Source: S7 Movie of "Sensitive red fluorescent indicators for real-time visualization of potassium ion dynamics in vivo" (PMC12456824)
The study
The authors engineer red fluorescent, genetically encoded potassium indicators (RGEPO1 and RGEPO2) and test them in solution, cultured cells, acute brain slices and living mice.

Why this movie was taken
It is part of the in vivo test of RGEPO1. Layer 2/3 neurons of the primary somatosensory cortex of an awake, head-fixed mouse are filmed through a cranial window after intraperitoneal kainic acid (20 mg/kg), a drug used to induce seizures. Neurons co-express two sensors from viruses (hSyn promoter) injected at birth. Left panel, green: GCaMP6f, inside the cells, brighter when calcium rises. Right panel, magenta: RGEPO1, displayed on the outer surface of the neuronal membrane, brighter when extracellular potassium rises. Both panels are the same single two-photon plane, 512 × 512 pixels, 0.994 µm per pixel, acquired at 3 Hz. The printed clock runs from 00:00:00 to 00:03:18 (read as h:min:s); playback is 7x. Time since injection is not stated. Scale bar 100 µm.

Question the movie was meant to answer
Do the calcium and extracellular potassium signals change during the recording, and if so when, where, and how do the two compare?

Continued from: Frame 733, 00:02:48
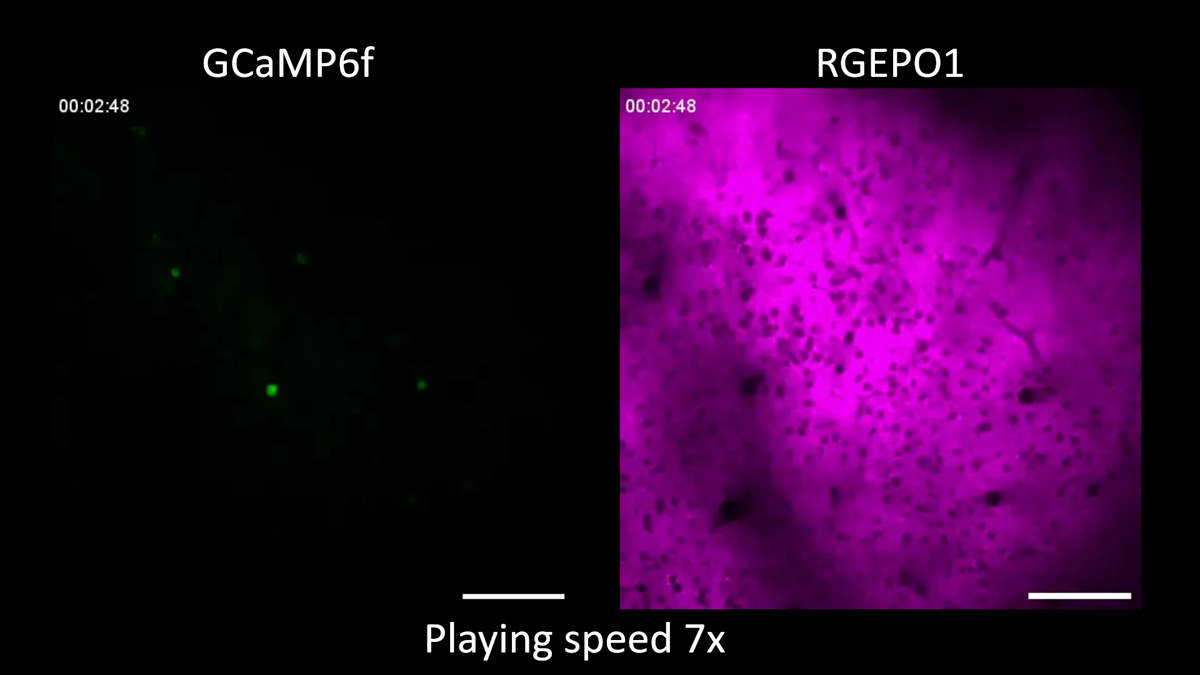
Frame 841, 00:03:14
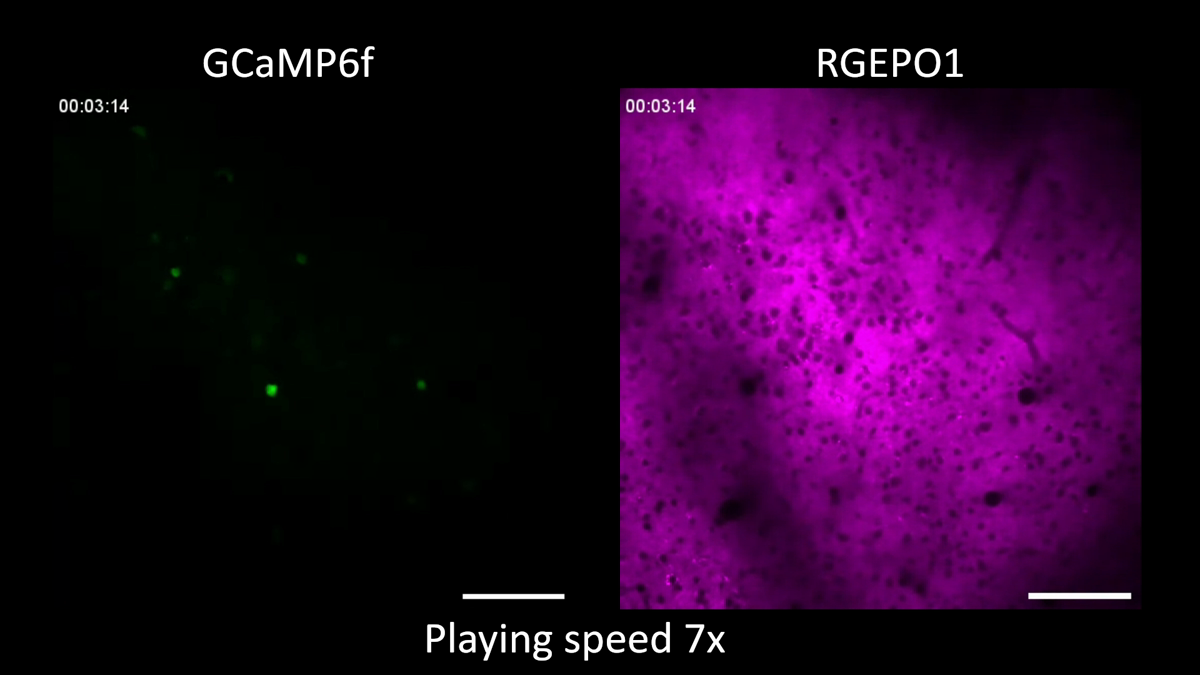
The tissue keeps clearing extracellular potassium, and a few neurons begin to show calcium again. RGEPO1 dims across the field, faster until about 3:05 and then more slowly, and outside the saturated islands it is now close to its starting level. The saturated zone shrinks to small islands in the central patch, and cell-body shadows regain contrast around them. A slowing decline is expected when pumps and astrocytes draw potassium down toward its resting level, though some bleaching could contribute. The remaining islands need not mean high potassium, because this patch was already near display maximum before the rise.

GCaMP6f neuropil stays almost dark, so there is no new network surge. A handful of faint somata and rings become visible late, mostly by 3:14, chiefly in the part of the patch toward the corner where the calcium wave left. They suggest early, sparse recovery of calcium or firing, or fading acidification unmasking the sensor. The brightest holdouts stay steady for another 26 s, favouring strong expression or sensor-filled nuclei over bursts.

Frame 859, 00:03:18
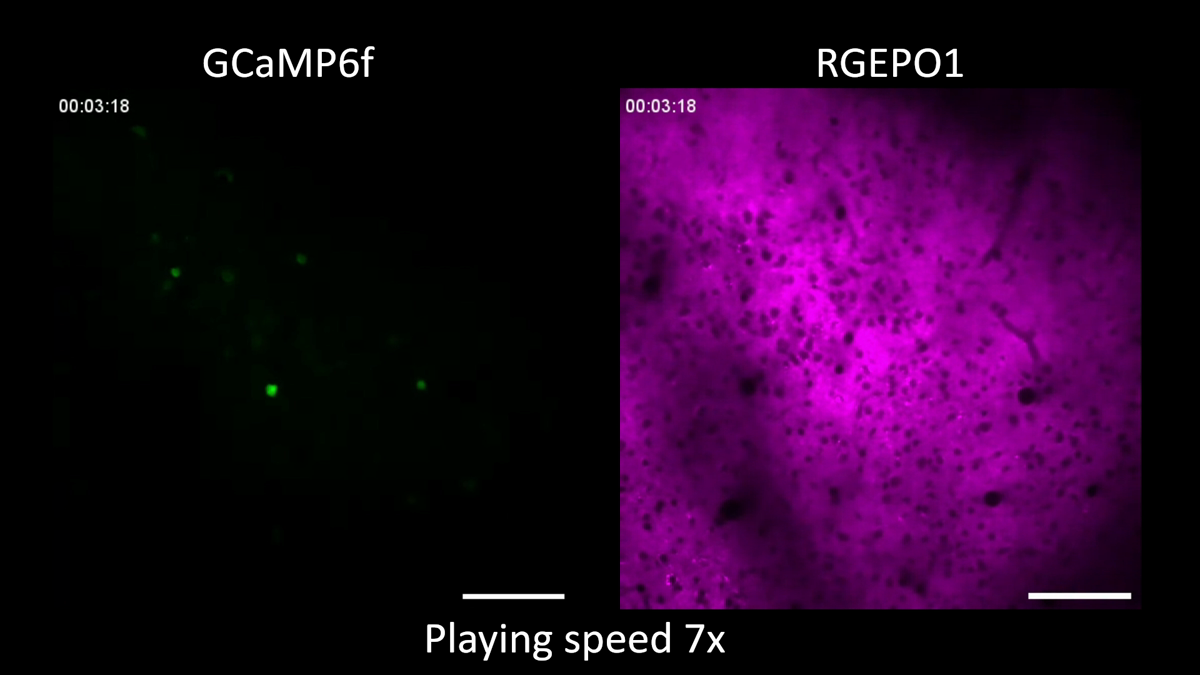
The tissue ends the recording still in its quiet, recovering state, with little change over these 4 s. GCaMP6f neuropil remains dark and the brightest compact somata hold steady. A few faint somata, in the central patch and beyond it, look marginally clearer. This is close to flicker, but it continues the sparse return seen by 3:14 and gives no sign of a new network surge.

RGEPO1 dims at most very slightly, as expected if pumps and astrocytes are finishing a slowing clearance of potassium. Away from the bright central islands it has returned to about its starting level; within them this cannot be judged.

Across the movie, patchy calcium surges came first, without a displayed potassium rise. A travelling wave followed, in which calcium and extracellular potassium rose together at each place within about a second. Potassium then rose again, broader and slower, and outlasted the neuropil calcium. The slow paired front, the lasting calcium rise, narrowed vessels and long silence make spreading depolarization the likeliest reading, but without electrical recording that, and any seizure before it, remain probable rather than shown.

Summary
Firing neurons take up calcium and release potassium into a narrow extracellular space, from which pumps and astrocytes normally clear it. Kainate strengthens excitation and can tip this balance. At first only scattered somata were active. From about 22 s calcium rose in somata and neuropil of the central patch, surging to peaks near 37 s and 46 s and fading by 1:07, without a visible potassium change. From 1:16 to about 1:28 a wave crossed the field at roughly 50 µm/s, and RGEPO1 brightened with it by some 20-30%, then partly fell back within seconds. RGEPO1 then climbed again for tens of seconds, and a second neuropil calcium rise, from about 1:31, followed close behind. Vessels narrowed as the wave passed. Calcium then collapsed, roughly in the order the wave had recruited the tissue, while RGEPO1 peaked around 2:21-2:25 and returned to about its starting level by 3:18, probably as pumps and astrocytes caught up. By the end GCaMP6f was darker than at the start. The likeliest reading is a spreading depolarization, perhaps following seizure activity.

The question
The movie answers this well for timing, less well for amount. Both signals change. The early calcium surges (0:34, 0:46) have no RGEPO1 counterpart. In the wave (1:16-1:28) the two rise together: RGEPO1 has its own front, at about the same speed and direction, level with the calcium or about a second ahead. They part afterwards: RGEPO1 is near its peak at 2:21, when neuropil calcium has largely gone. Bleed-through is unlikely: active somata show no RGEPO1 signal, and in the companion movie of another recording RGEPO2, inside neurons, dims as GCaMP6f surges. The potassium concentration and the rise in the centre of the patch are not known, because the display saturates there. The tissue also shifts sideways by about 7 µm, which limits late comparisons of single cells. Without electrical recording or a drug-free control, neither seizure nor its cause is proven.

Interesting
1. The paired wave (1:16-1:28) fits spreading depolarization: about 50 µm/s, calcium raised for roughly 50 s at each place, and long silence afterwards. In other work, spreading depolarizations arise during systemic kainate seizures and suppress them (PMC8044138). I am fairly confident, but DC-coupled recording with a potassium-selective electrode, and NMDA-receptor block, would test it.

2. RGEPO1 rises in two steps: a crest with the wave, a partial fall, then a larger, slower rise that begins a few seconds before the second calcium rise (about 1:31-1:43), which fills neuropil and puncta while most somata stay dark. Raised potassium may depolarize axons or dendrites locally. The order is clear, the cause a guess. Axon- and dendrite-targeted calcium sensors, with local potassium application, could test it.

3. A penetrating vessel narrows from about 16 to 12 µm with the wave and begins to reopen only near 1:55. Reduced oxygen could slow the pumps and prolong the potassium rise. The narrowing is measured, the link a guess. Imaging labelled plasma and tissue oxygen, with constriction blocked, would test it.

